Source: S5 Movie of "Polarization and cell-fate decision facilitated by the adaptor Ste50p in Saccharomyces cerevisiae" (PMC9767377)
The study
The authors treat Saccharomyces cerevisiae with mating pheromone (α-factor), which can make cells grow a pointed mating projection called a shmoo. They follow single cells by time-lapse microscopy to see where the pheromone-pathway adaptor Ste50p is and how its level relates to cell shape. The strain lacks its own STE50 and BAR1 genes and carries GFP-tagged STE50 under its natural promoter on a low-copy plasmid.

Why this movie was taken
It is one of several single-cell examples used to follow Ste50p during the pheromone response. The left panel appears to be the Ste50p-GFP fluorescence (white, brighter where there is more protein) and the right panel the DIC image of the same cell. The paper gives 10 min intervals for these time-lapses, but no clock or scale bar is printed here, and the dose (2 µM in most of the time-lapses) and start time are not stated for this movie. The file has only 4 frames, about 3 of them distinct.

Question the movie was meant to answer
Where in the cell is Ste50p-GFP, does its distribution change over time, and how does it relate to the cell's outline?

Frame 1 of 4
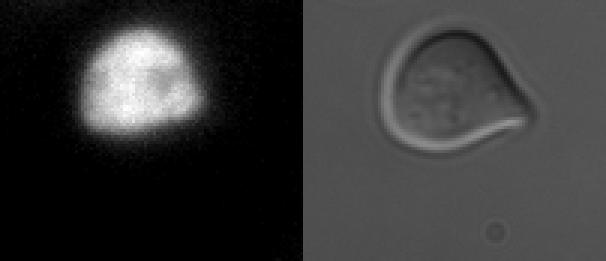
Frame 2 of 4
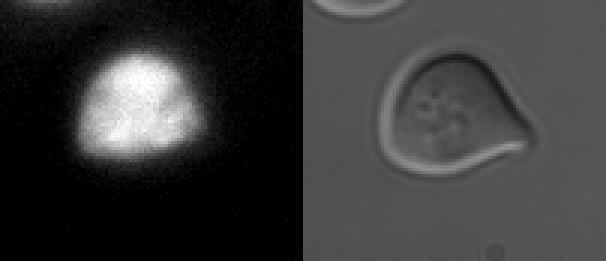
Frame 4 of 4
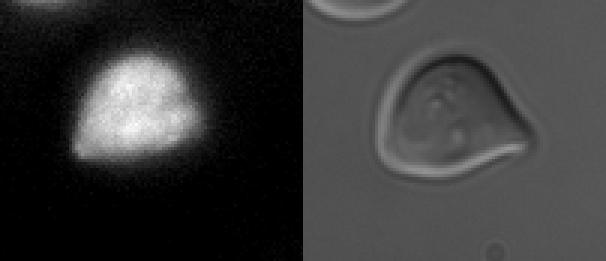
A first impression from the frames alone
A second polarity site forms far from the first projection and gathers a cortical Ste50p-GFP patch. Seen: frames 1 and 2 show no patch on the far flank. By frame 4 this flank is a corner with Ste50p-GFP at its point, and my earlier note records a brighter compact patch there in frame 3. The first projection neither lengthens nor shows a patch. Known: shmooing cells in persistent pheromone can make successive projections, and RA-domain binding to Cdc42p could bring Ste50p to an active site. Inference: the cell has given up the first site and built a distant one, and Ste50p marks the site in use. The large angle fits loss and new assembly, perhaps at a former bud-site landmark, better than a short slide from the old tip.

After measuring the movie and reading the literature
Yeast marks its second mating projection with Ste50p
A yeast cell kept in mating pheromone, whose first pointed projection is already empty of the signalling protein Ste50p, starts a second point on the far side with a small Ste50p spot; the source paper already reports this and appears to show the same cell in a figure.

What is not tested comes first. No Cdc42p, Bem1p or bud-scar marker was imaged, so loss of the polarity machinery at the old tip is not shown, and a former bud site setting the angle is a guess that this movie cannot test. Nor can one optical sheet prove that the spot is at the cortex.

What is seen is a cell held in mating pheromone that starts a second mating projection. In frame 1 it already has a point on its right. Ste50p-GFP fills the body but stops short of that tip in 4 of 4 frames, so the first site was already empty and the movie does not show it being given up. The opposite lower-left flank sharpens into a corner: its GFP radius goes 21.1, 22.2, 23.7, 25.2 native pixels while other directions change little. In 2 of 4 frames a compact spot there is the strongest cortical spot in the cell (robust z 5.3 in frame 3, 3.9 in frame 4; 2.6 and 3.2 elsewhere in frames 1 and 2). The corner is about 125-131° from the first tip. The observation is confirmed.

Several measurements weaken the patch. The mean corner band does not rise (0.64, 0.60, 0.61, 0.64), the bulge may precede the spot, and an off-tip peak in S4 also reaches z 3.9.

A second point with a spot appears in 3 of 3 cells that make one, counting S5, S1 and S4. The spot is strongest at the second site in 7 of 7 late S1 frames but only 3 of 12 S4 frames, and the old projection is dim there, not empty. No second site was seen in sampled frames of S9 or the R296G mutant S6; S2 is a first-shmoo cell.

The paper reports this directly. It cites S1-S5 Movies for Ste50p foci at shmoo initiation sites, says they are easiest to see at the second shmoo, finds them in 64.4% of 59 cells, and describes Ste50p leaving the first shmoo for the second. Fig 3F appears to show this very cell at 140 and 350 min, the second shmoo fully grown at this corner and the first empty; the match is by eye. The S1 and S3 Fig images could not be read, only their legends.

Second projections by 4 h are also described in PMC8824340.

Verdict: a real second projection (about 95%), with a real Ste50p spot at its point (about 85%), already in the source paper. Only the angle, measured in one cell, is not in what I read, and it has little interest alone.

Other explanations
1. The spot is texture or a passing vesicle under the cortex: about 12%. For: flat mean band; an off-tip z of 3.9 in S4 and values of 3.7-4.8 in S9 frames where neighbouring cells merged. Against: two successive frames at the growing corner; S1 has its top spot at the second site in 7 of 7 late frames; clean S9 frames 25-29 give only z 2.1-3.2.
2. Drift, focus or display scaling: about 3%. For: frame 1 is shifted and brightness is display-scaled. Against: frames 2-4 nearly align, DIC changes at the same corner, the spot is unsaturated.
3. Short slide of the old site: about 2%. Against: about 130° apart, old tip already empty in frame 1. The 3-pixel move within the new corner may be wandering or tip growth; four frames cannot decide.
4. A bud, not a shmoo: about 2%. Against: tapering point here and in Fig 3F, no round neck.
5. Landmark-set versus random site: cannot tell.

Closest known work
PMC9767377 (source, opened): same protein, same movie, apparently same cell, same conclusion. Left over: only the angle, about 130° in one cell.
PMC8824340 (nearest other paper, passages opened): wild-type cells make a second projection by 4 h in α-factor, fewer in bud6 mutants, while spa2 mutants keep extending the first. Same behaviour, no Ste50p in those passages.
PMC10569529, PMC9027094, PMC8315557 (search abstracts only, a check, not opened): polarity sites relocate during mating.
PMC3718343, PMC4831791 (keyword search within the paper): no matching passage.

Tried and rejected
Mean cortical band intensity by angle: no corner enrichment in any frame. Patch before bulge: rejected, radius already rises in frame 2. Whole-image registration of frame 4: DIC and GFP shifts disagreed by about 3 upscaled pixels, so GFP was measured with almost no shift. Spot detector on S9: neighbours merge in frames 12-23 (z 3.7-4.8), so only frames 9 and 25-29 (z 2.1-3.2) serve as a negative. S1 frame 2 also merged with a neighbour (z 4.3), not counted. S6 and S2 judged by eye only. The note that about 3 frames are distinct is wrong: all four differ. A noise simulation for the z values was not run.

